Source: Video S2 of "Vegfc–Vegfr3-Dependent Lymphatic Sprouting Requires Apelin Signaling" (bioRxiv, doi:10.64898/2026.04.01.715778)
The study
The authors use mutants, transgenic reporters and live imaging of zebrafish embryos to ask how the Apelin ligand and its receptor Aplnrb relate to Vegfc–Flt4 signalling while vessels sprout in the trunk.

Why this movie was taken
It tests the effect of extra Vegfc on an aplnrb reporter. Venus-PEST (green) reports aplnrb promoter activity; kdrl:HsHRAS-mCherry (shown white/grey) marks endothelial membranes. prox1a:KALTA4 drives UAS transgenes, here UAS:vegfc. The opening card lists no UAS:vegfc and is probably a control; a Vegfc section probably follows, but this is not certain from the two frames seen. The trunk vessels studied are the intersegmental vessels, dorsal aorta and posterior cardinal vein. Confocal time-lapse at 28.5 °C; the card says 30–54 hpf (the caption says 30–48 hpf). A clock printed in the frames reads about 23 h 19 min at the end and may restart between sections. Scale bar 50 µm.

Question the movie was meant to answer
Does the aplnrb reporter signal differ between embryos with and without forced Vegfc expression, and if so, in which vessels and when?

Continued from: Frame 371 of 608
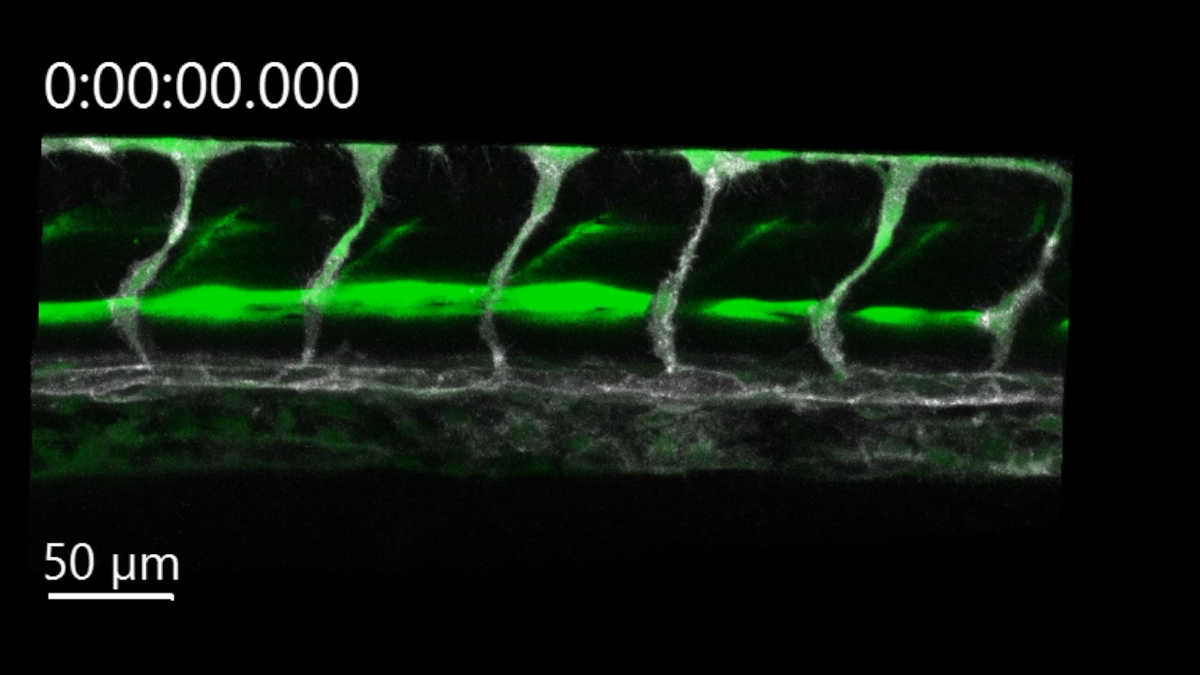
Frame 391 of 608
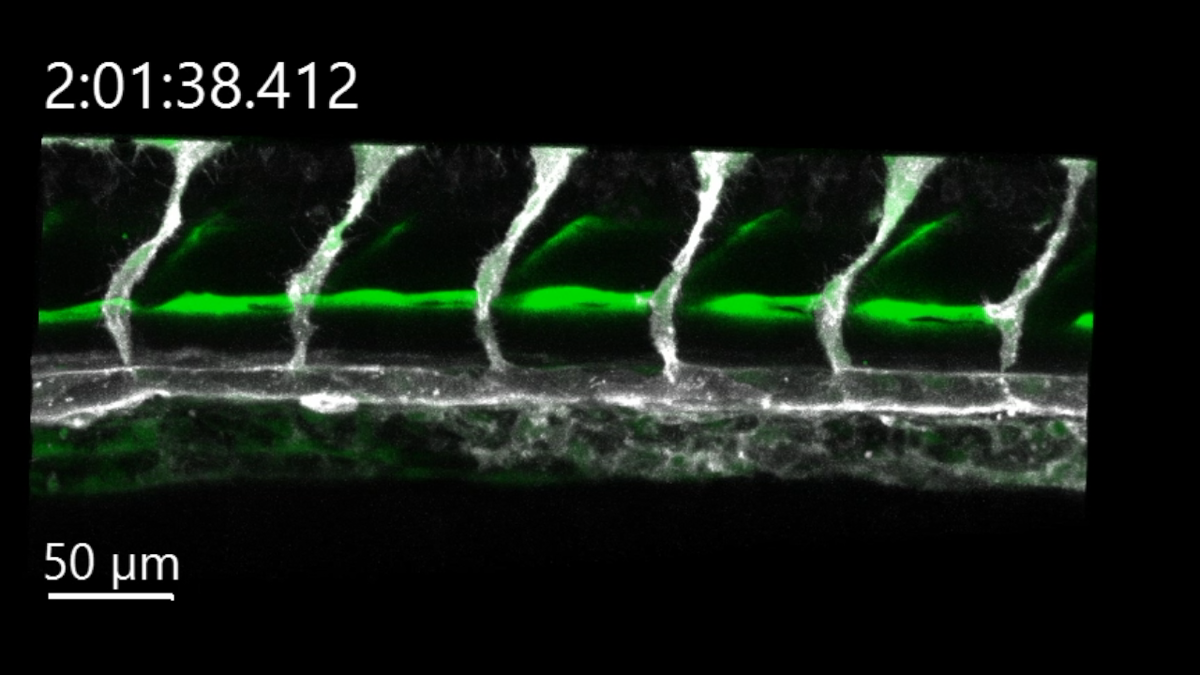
Through the first two hours, this second trunk stays in the late primary-sprouting state, and no secondary sprout leaves the vein. The intersegmental vessels remain connected from the aorta toward the dorsal side, and their walls still carry filopodia at 2 h. A small mCherry-positive projection appears beside the fourth vessel's bend, and the last vessel keeps a blunt one at the same level, near the horizontal myoseptum. If the bright muscle expresses Vegfc, these vessels lie next to a source, but an attractive effect is only a guess.

Venus persists in individual stalk cells, including one at the third vessel's bend, while the lower stalks remain weak. mCherry dips at 1 h and then brightens everywhere, masking Venus, so no promoter shutdown can be inferred. Faint Venus patches persist in the venous region, many without clear mCherry outlines, so aplnrb induction in the vein remains unproven.

Flat, bright cells along the aortic floor by 2 h could be haemogenic endothelium.

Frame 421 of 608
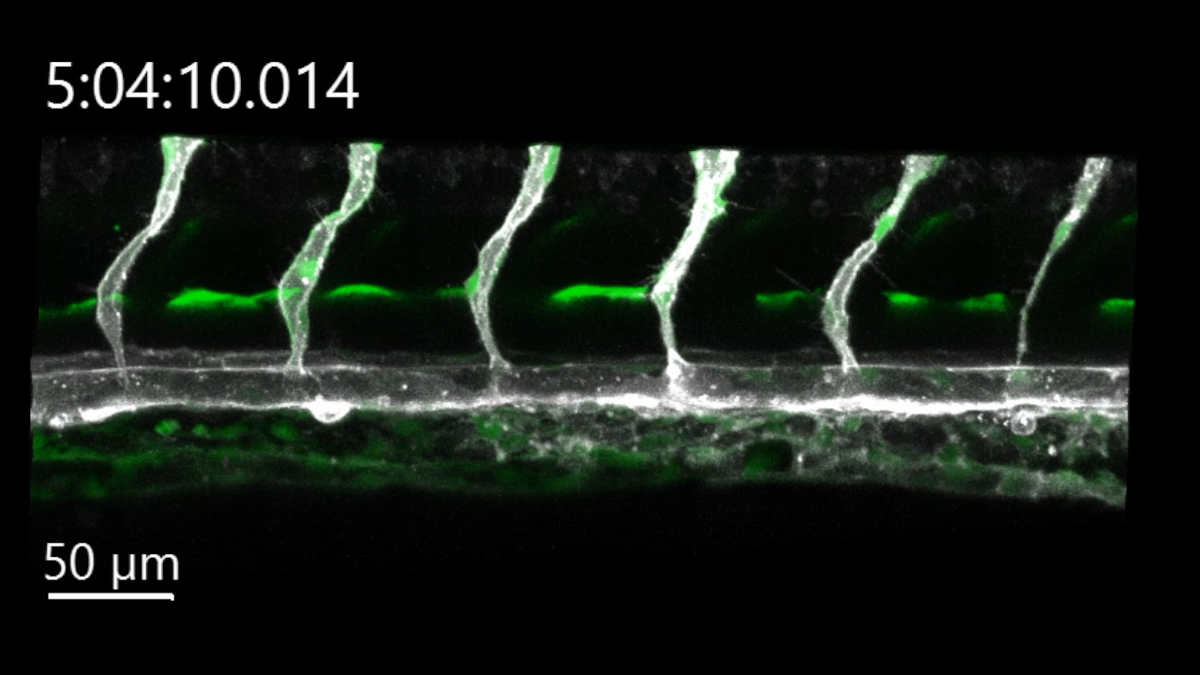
The intersegmental vessels are changing from sprouts into tubes, but unevenly. By 5 h the fifth vessel has sharp paired walls from the aorta to just above its bend, with a rounded upper end beneath a Venus-bright cell. This suggests a lumen opening upward toward a still-unopened segment, although no flow is visible. The last vessel instead withdraws its blunt projection after 3 h and thins to a strand by 5 h. Its Venus-positive cell body shifts up from near the bend, probably by dorsal migration along the stalk.

Small, rounded Venus patches become clearer in the venous region, where the signal rises by more than half from 2 to 5 h while the aorta stays flat. This hints at rising aplnrb promoter activity, but few patches have clear mCherry outlines and no secondary sprout is evident. Muscle signal halves and breaks into segments. Weaker patches at this level faded over the same hours in the baseline embryo, so the fading is probably not an effect of forced Vegfc.

Below the second vessel, a flat cell in the aortic floor rounds and bulges downward, consistent with blood stem cell emergence. A ring-like cell also appears beneath the last vessel.

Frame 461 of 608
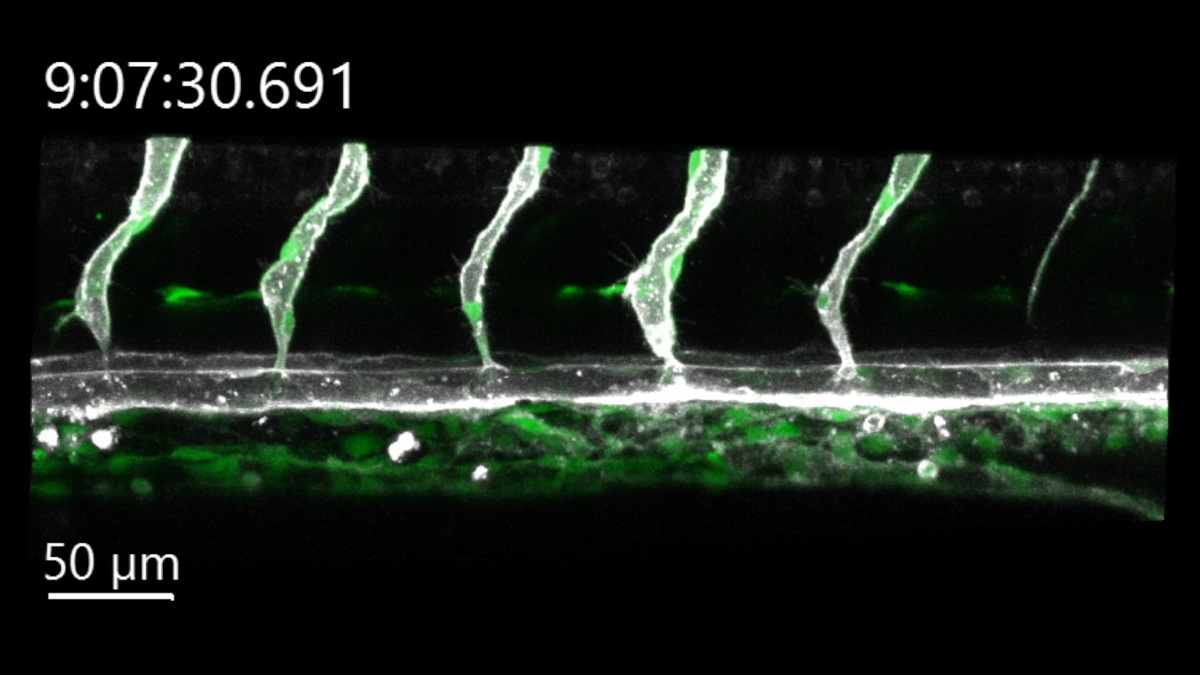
In this UAS:vegfc embryo, the venous region is now raising aplnrb promoter activity. Its scattered Venus patches brighten and merge into a broad domain from 6 to 9 h, reaching nearly three times the 2 h level, whereas the baseline vein stayed Venus-poor at the same clock times. The aorta and intersegmental stalks hardly change, and Venus rises while the muscle signal fades, so a general gain in brightness or muscle spillover is unlikely. The rise fits induction by Vegfc, direct or indirect, although many patches still lack clear mCherry outlines.

Secondary sprouting is at most beginning: a faint, Venus-containing strand crosses the aorta below the second vessel by 8–9 h, and the first extends a Venus-positive side process of unknown origin.

The last vessel visibly separates from the aorta by 6 h; its Venus-positive body then moves dorsally out of view, leaving a thin strand. In other zebrafish, some primary vessels leave the aorta even when secondary sprouts are blocked (PMC6737902), so excess Vegfc need not be the cause. The third vessel's Venus-positive region instead shifts toward the aorta, and the fourth's filopodia-rich bend widens into a probable lumen.

Below the second vessel, the bulging aortic cell flattens by 7 h and is gone by 8 h, so its emergence remains unproven.

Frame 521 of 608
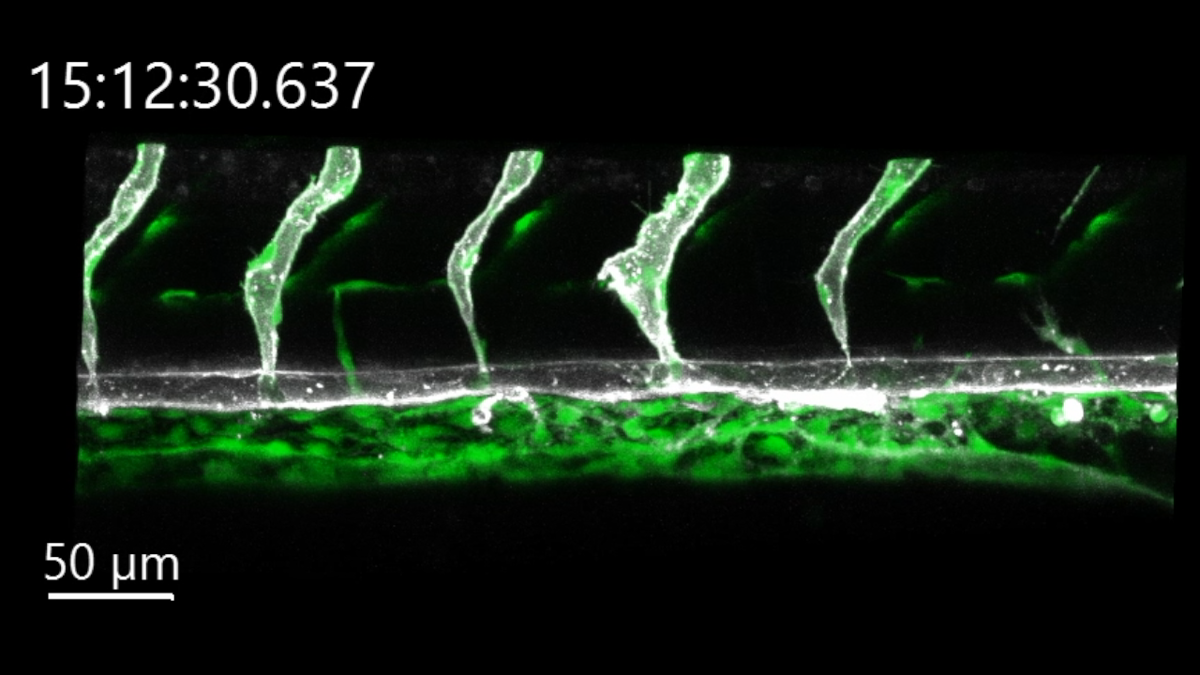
The venous region is now strongly raising aplnrb promoter activity: from 9 to 15 h its Venus increases about 2.5-fold and the patches join into a nearly continuous sheet, while the aorta stays low and the third vessel's lower-stalk cell dims. Most of this selectivity is clear by 13 h. At 14–15 h mCherry dims and Venus also looks brighter in stalks and muscle, so part of the last step may be unmasking. The baseline vein stayed Venus-poor throughout.

Secondary sprouting now looks likely. Near the last vessel's former base, a fine Venus-positive thread stands above the aortic roof by 12 h and becomes an mCherry-positive, branched process at 14 h; by 15 h it extends toward the myoseptum, with a Venus-positive trail crossing the aorta from the venous side. A second Venus strand grows clearer between the second and third vessels and bends along the myoseptum by 15 h, but without mCherry it could be a low-kdrl venous sprout or a non-vascular cell.

The last vessel's remnant shortens and breaks up, probably regressing. Below the third vessel, a bright aortic-floor cell swells at 12–13 h and leaves ring-like profiles beneath by 15 h, suggesting haematopoietic emergence.

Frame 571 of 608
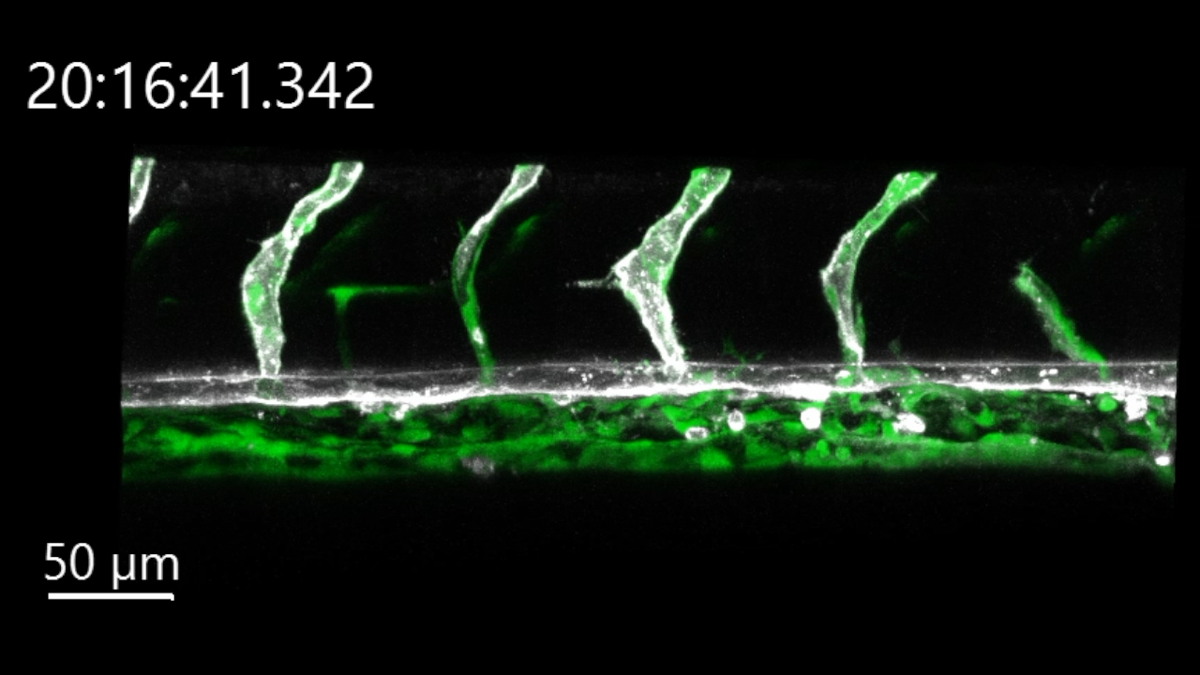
The venous region is now sending out sprouts that keep the aplnrb reporter on. The branched sprout at the last vessel's former base reaches the myoseptum by 16 h, with filopodia at its tip, then stops advancing and becomes thicker and strongly Venus-positive, unlike the Venus-poor baseline sprout. In this UAS:vegfc embryo, that fits Vegfc sustaining promoter activity in migrating cells, though inherited Venus may contribute.

Venus also spreads from the aorta crossing up the third vessel's lower stalk from 16–17 h, while that vessel's mCherry falls by about half by 20 h and its neighbours' does not. The vein is mCherry-poor too, so venous cells are probably replacing arterial ones from below. Venus appears beneath and beside the fifth's base from 18 h, perhaps a similar joining, but local induction is possible. Small spiky Venus processes flank the fifth, and the fourth's bend holds a thin process, about 17 µm long by 20 h, along the myoseptum.

The T-shaped strand lengthens along the myoseptum as its stem fades. Wild-type lymphatic sprouts in this study's other movie bend the same way, but they carry mCherry, which this strand lacks.

The bright aortic-floor plaque breaks up by 17–18 h, and rounded cells lie beneath it by 20 h, strengthening the case for haematopoietic emergence.

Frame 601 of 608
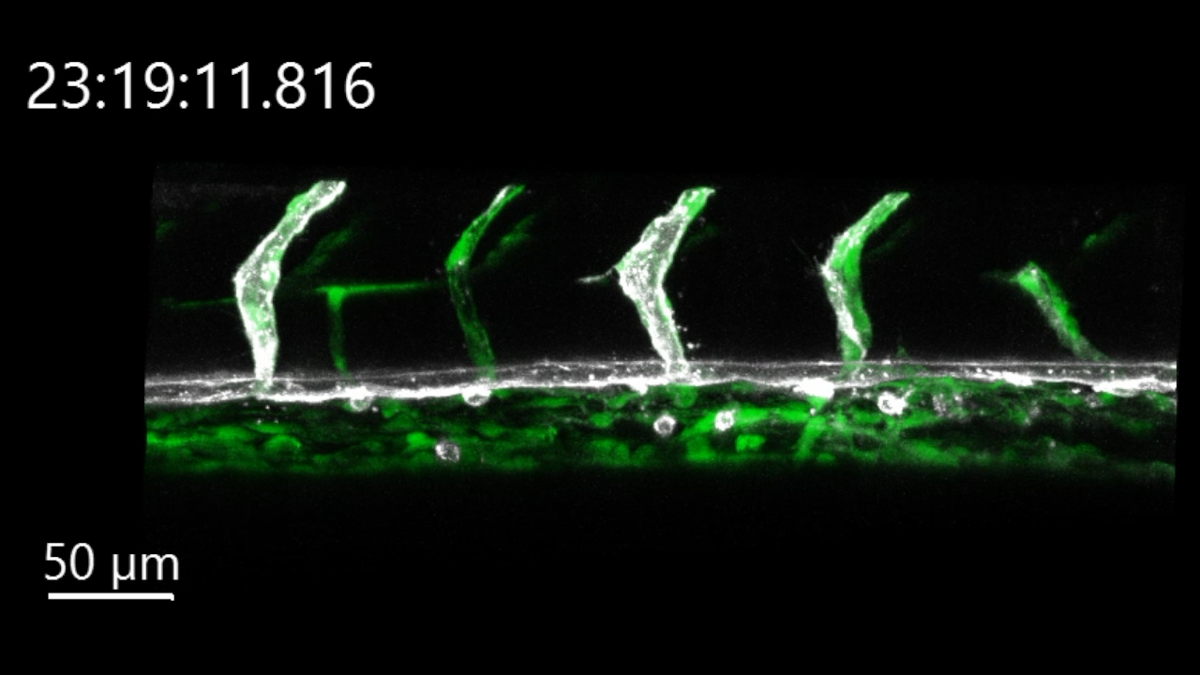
The third intersegmental vessel is probably turning from artery into vein. Its mCherry, still bright in the other vessels, falls to a remnant by 23 h, while Venus fills its stalk and continues across the aorta toward the venous region. Cells in the vein are Venus-high and mCherry-low, so arterial cells are probably being replaced by venous ones, although the same cells could be switching identity. Venus fades in the lower stalk and strengthens above the bend by 23 h, consistent with these cells moving dorsally or with uneven promoter activity.

The fifth vessel is an earlier or partial version. At 21 h a Venus-positive bridge spans the aorta from the venous region to its base; by 22–23 h Venus fills the stalk's rear side to the bend, pressed against an mCherry-bright strand, as its crossing weakens. No flow confirms either connection, and local induction remains possible.

The last sprout stays at the myoseptum, extending a fine sideways process by 23 h as its lower end dims. The T-shaped strand's stem brightens again, so it has not detached; with no detectable mCherry, a non-vascular cell is still possible.

Venus in the venous region falls about 40% from its 15 h peak but stays far above baseline. In this UAS:vegfc embryo, reporter induction is concentrated in the vein and probable venous sprouts, while the aorta stays low.

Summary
In the zebrafish trunk, aortic cells form intersegmental vessels first. Venous cells sprout later, driven by Vegfc–Flt4 (known from other work), and join these arteries or found lymphatics. Venus-PEST follows recent aplnrb promoter activity.

In the baseline embryo, Venus began high in dorsal junctions and stalk cells and low in aorta and vein. Primary sprouting finished by about 3 h, and stalks became tubes. A Venus-poor strand, probably a venous sprout, rose beside the last vessel from 6–8 h and reached the myoseptum region by about 12 h; another linked the aortic floor to the second vessel's base. By 24 h, Venus persisted in some intersegmental vessels but had nearly gone from others; the vein stayed low.

The UAS:vegfc embryo had similar intersegmental vessels at the start, with faint venous-region Venus. This rose steadily from about 3 h into a nearly continuous sheet by 15 h, then eased. A probable sprout emerged at 12–14 h, reached the myoseptum by 16 h and became strongly Venus-positive. From 16–23 h, Venus-positive, mCherry-poor cells apparently replaced the third vessel's arterial wall, and Venus spread along the fifth. The aorta stayed low.

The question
Yes for these two embryos. The cards assign only the second to UAS:vegfc; both carry prox1a:KALTA4. The venous region is Venus-poor throughout the first (frames 61–301). In the second it is slightly raised at 0 h (frame 371), nearly three times its 2 h level by 9 h (frame 461), about seven times by 15 h (frame 521), and still more than four times at 23 h (frame 601). Probable venous sprouts also become Venus-positive (frames 571–601), whereas the baseline sprout is mostly Venus-poor (frames 181–301). Intersegmental vessels express Venus in both at similar levels until about 13 h, so brightness settings alone do not explain the venous difference.

This fits Vegfc inducing aplnrb in vein and its sprouts, directly or indirectly. However, only one embryo represents each condition, bright mCherry masks some Venus, and many venous-region patches lack clear mCherry outlines.

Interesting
1. In the UAS:vegfc embryo, the last intersegmental vessel separated from the aorta by 6 h, well before a sprout emerged beside it. This may be normal: primary vessels can disconnect even when secondary sprouting is blocked (PMC6737902). Excess Vegfc might add to it. The separation is fairly certain, its cause is not. Count disconnections across sibling embryos with and without UAS:vegfc, with a flow marker.

2. A Venus-positive, T-shaped strand spread along the myoseptum with no detectable mCherry. Lymphatic sprouts bend this way, and cells taking over the third vessel are also mCherry-poor, but it could be a muscle or neural cell. My confidence is low. Add flt4 or lyve1b reporters, or photoconvert venous cells and follow them.

3. Rounded, Venus-poor cells appeared beneath the aortic floor in both embryos, and a swelling plaque broke up in the second at 17–18 h. Since aplnrb-negative cells bud from this floor (PMC12936188), this suggests haematopoietic emergence, with moderate confidence; passing blood cells are possible. Image a runx1 or cd41 reporter every few minutes, and compare counts to test whether Vegfc matters.

